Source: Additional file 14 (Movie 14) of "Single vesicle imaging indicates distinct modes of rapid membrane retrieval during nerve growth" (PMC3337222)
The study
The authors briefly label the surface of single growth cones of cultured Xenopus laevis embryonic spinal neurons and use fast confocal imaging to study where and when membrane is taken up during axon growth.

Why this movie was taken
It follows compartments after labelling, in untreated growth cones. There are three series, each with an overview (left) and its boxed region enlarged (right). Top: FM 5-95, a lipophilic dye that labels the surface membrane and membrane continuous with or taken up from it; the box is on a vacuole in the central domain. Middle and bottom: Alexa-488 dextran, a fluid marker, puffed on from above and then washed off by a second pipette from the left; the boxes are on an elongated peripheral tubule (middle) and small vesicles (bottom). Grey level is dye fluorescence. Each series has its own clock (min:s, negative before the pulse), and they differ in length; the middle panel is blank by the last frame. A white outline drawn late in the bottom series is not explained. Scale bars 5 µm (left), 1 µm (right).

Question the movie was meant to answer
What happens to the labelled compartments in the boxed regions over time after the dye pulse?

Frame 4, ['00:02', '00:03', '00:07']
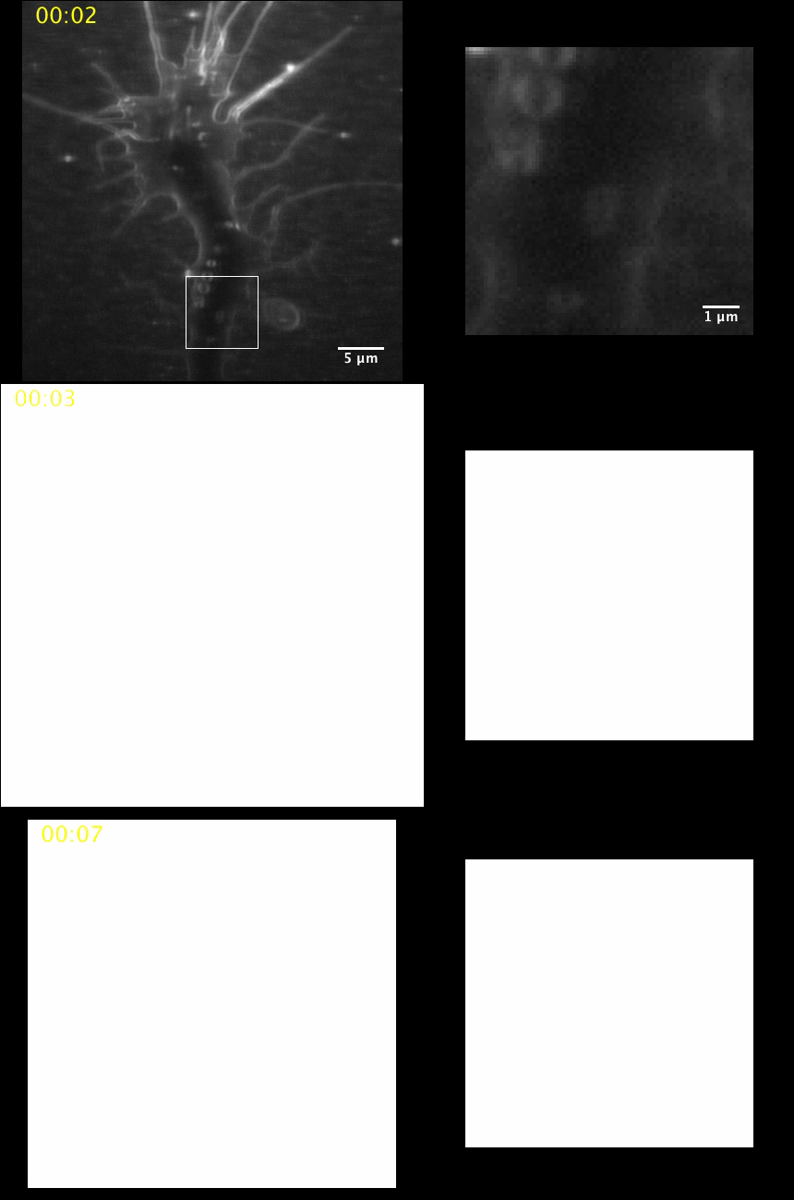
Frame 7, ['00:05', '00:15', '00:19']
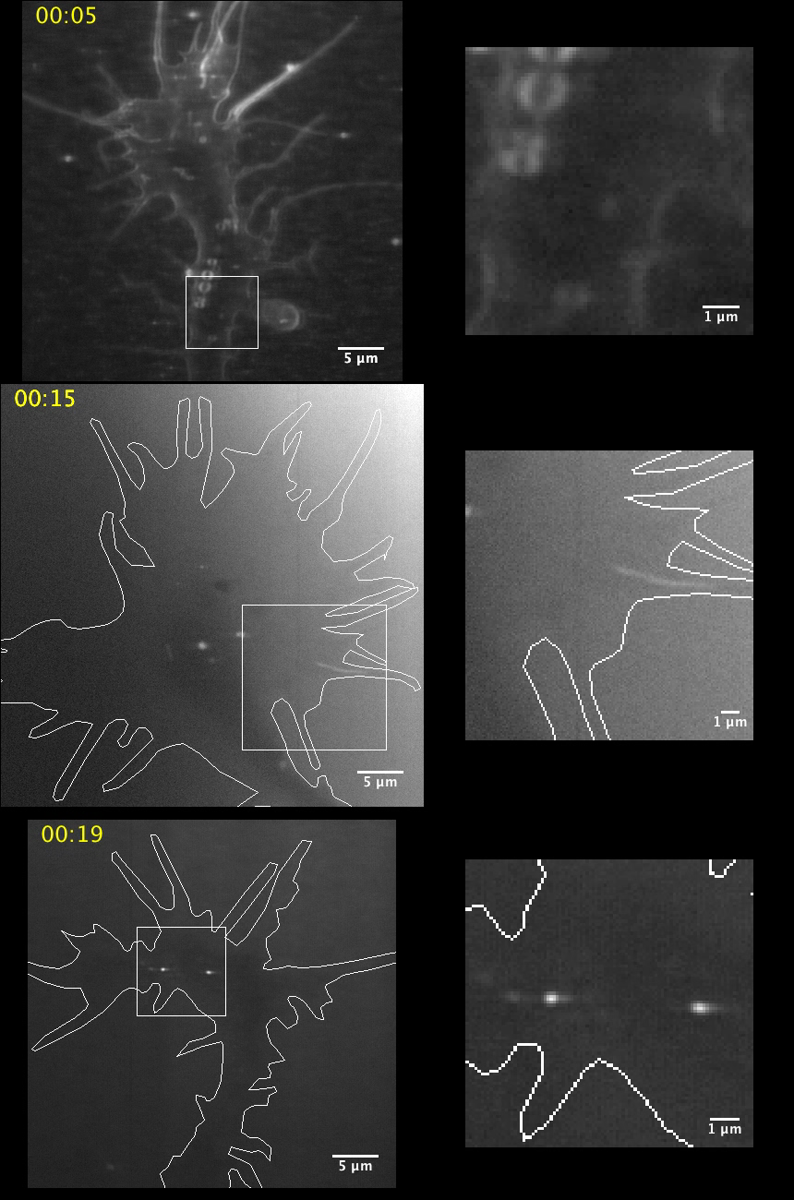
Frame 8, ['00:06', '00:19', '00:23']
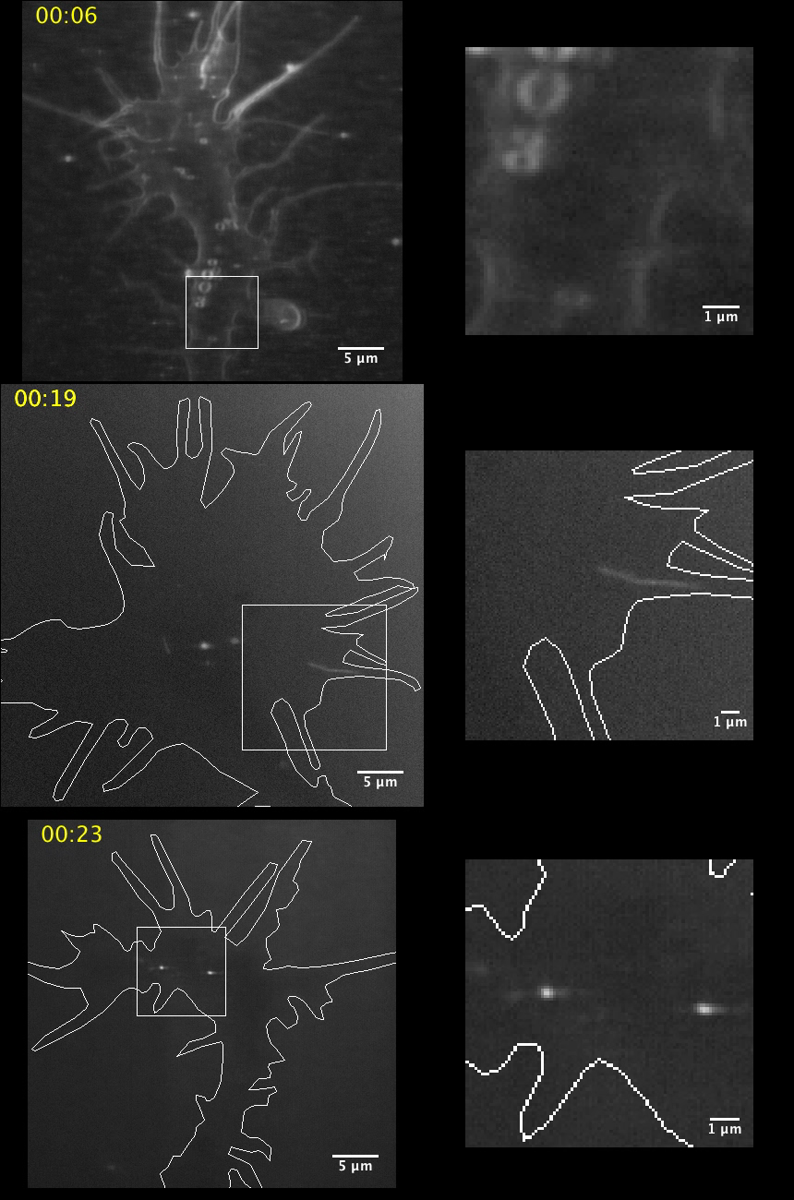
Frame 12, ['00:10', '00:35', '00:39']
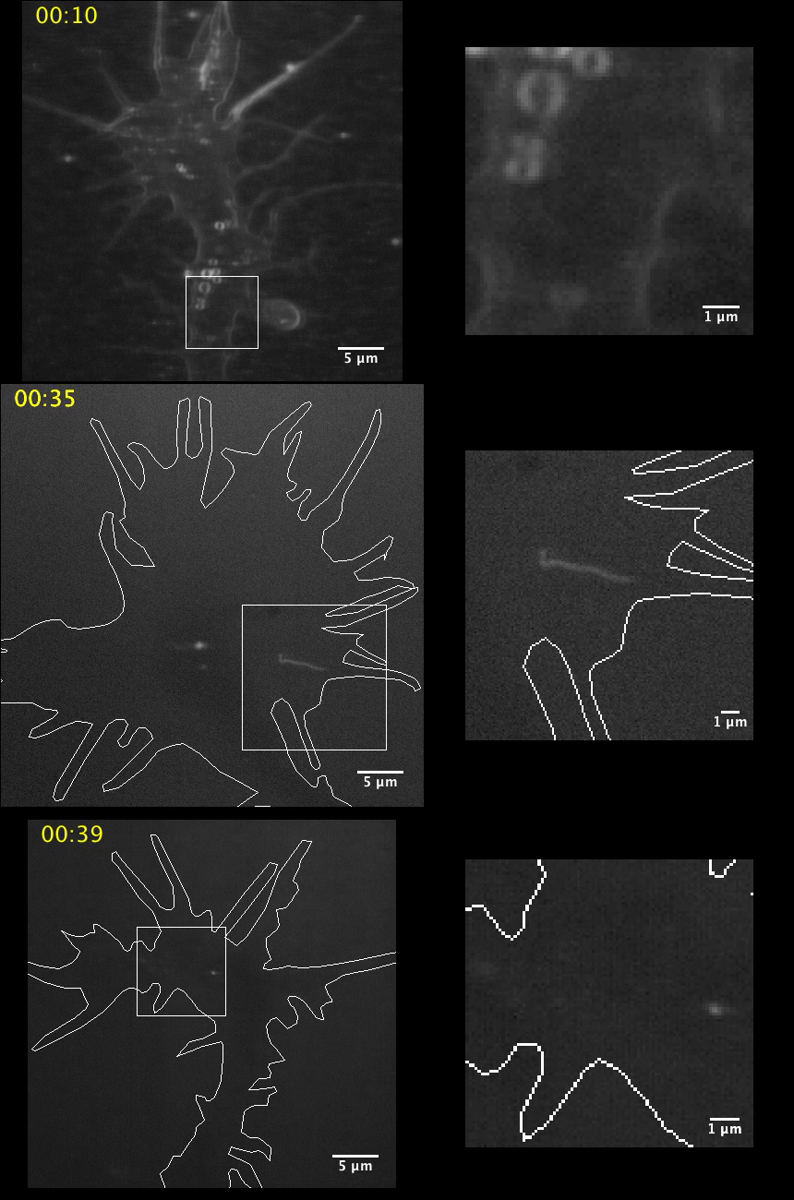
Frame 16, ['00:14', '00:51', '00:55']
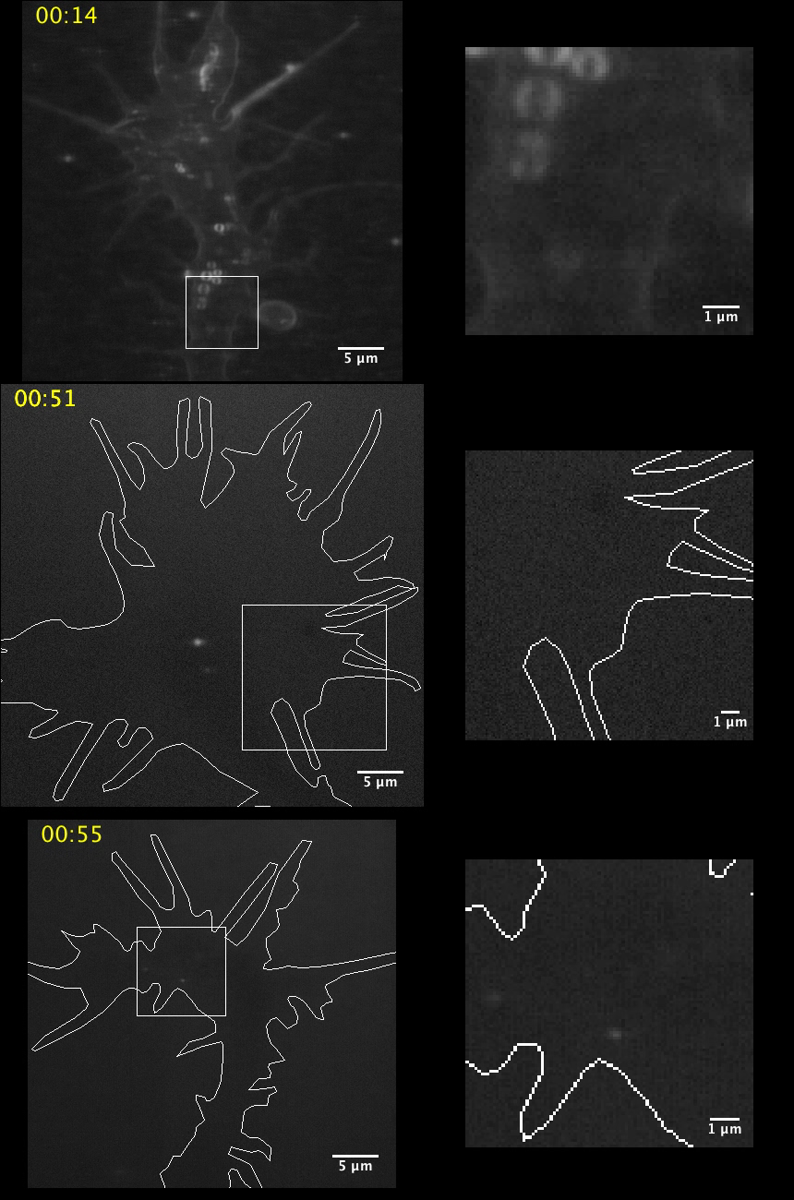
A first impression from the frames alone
Several dextran compartments share a pattern of delayed loss of label over one or two frames, each at its own time. One bright punctum is present at 00:31 and absent at 00:35. The other dims and is nearly gone by 00:43. The tubule in another cell goes between 00:47 and 00:51. The losses are not synchronous within a cell and look more like individual events than a shared decay. If these are fusion events, a large share of freshly retrieved fluid returns to the medium within about half a minute, so net membrane retrieval would be much less than the uptake suggests. The recycling reading is inference, because focus loss could produce the same pattern for small vesicles.

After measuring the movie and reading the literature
Freshly swallowed fluid packets vanish one by one
In two nerve growth cones a dye-filled tubule and two dye-filled spots lose their label within one to three frames (4 to 12 s), each at its own time; the source paper already shows these losses, and the movie cannot tell release to the outside from movement out of view or internal mixing.

The deciding tests for cause cannot be run on this movie: there is no z-stack, fusion marker or fusion block. The one repeat test available, the other dextran movie, gave no clear case (0 of 1).

A growing nerve tip swallows membrane and fluid. The first reader saw packets of swallowed dextran lose their label abruptly, each at its own time, and suggested that the fluid went back outside.

The losses are real in 3 of 3 named compartments, in two cells. The left spot falls by 94% between 00:31 and 00:35, while its neighbour is unchanged and no equal spot appears elsewhere. The tubule shows no decay from 00:23 to 00:47, then is absent at 00:51. The right spot fades by 25% first and then goes over two to three frames, so 'abrupt' fits 2 of 3. Outside the box, another spot in the tubule cell also goes, between 00:23 and 00:31. Shared bleaching or a cell-wide focus change cannot explain different times within one field. The brighter tubule inset at 00:47 is display scaling.

The cause is untested. For the tubule, opening to the outside is the simplest reading: the whole length goes at once, without residue or a displaced copy. No released cloud was seen, but at one frame per 4 s it would not be expected. For small spots the case is weaker. The right one keeps its width as it halves, which argues against blur, but it shifts and looks broader in its last faint frame. In Movie 12 one bright spot seemed to vanish but had jumped about 1.2 micrometres and lost about 43% of its flux; another dimmed over about 12 s. Of 59 tracks there, 29 ended bright, and 27 of these had a bright neighbour, as merging or crowding would give. Total signal there also declined about tenfold. These movies cannot say what share of swallowed fluid returns.

The source paper already reports the finding. Its text describes dye unloading by peripheral tubules and small vesicles as early as 20 s, proposes rapid exocytic recycling and gives dilution as the alternative. Figure 11B and C mark the same losses at the same times; Figure 9B shows the usual fate, merging; Figure 1 shows only the assay. Dextran-carrying tubules with fast turnover are known in HeLa cells (PMC2726289).

What remains new is small: the measured loss shapes, and further losses in the same cell that the figure does not mark. It is a correct rediscovery, so it scores low.

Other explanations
1. Movement out of the focal plane (about 20% tubule, 40% puncta). For: single plane; right punctum shifts and is broader at its last faint frame; a Movie 12 punctum jumped about 1.2 um in 2 s and lost about 43%. Against: the tubule would have to leave all at once; the right punctum does not broaden while halving; a cell-wide focus change is excluded when the left punctum goes, because the right one is unchanged (17326 to 17913).
2. Fusion with an unlabelled compartment and dilution (about 15-20%). For: named by the authors; merging is seen in Movie 12. Against for the tubule: about twenty-fold dilution needed, no residue.
3. Photobleaching (under 5% for the steps). Against: no decay of the tubule before the step. For a slow part only: left punctum down 9%, right down 25% before loss, and total Movie 12 signal falls about tenfold over the movie.
4. Display or splicing artefact (under 3%).
5. A pocket never sealed from the surface that opened wider: not excluded, and the paper documents such open vacuoles.

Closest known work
PMC3337222 (opened; the source paper) is nearest: same events, same times, same reading. Left as new: only the measured loss shapes and two further losses outside the box in the tubule cell that Figure 11 does not mark.
PMC2726289 (opened, passages): GRAF1 tubules in HeLa cells carry dextran and are completely turned over in 10 min; no single-tubule emptying in seconds, not neurons.
PMC8261248 (opened, passages): review; macropinosome membrane and fluid recycle to the surface; no single events.
PMC5611439 (abstract in search only): reversible fusion in photoreceptors, other vesicle type.

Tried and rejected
Central spots as bleaching control: rejected, present before the pulse. Unmasked tubule and puncta peaks caught the drawn outline; the rising overview sum of the tubule is partly outline masking and is replaced by a check. First Movie 12 tracking followed the outline, redone; one script returned nothing. A Movie 12 'sudden loss' was a jump once the window was widened; I earlier called that spot stable, but its flux fell 28% over 24 s before the jump. The left-edge trace in a check sat on the outline and is not used. A difference search caught the clock text, repeated in a check. The frame 1/2 similarity test was not exact in pixels though the drawn values match, of no consequence for the losses.

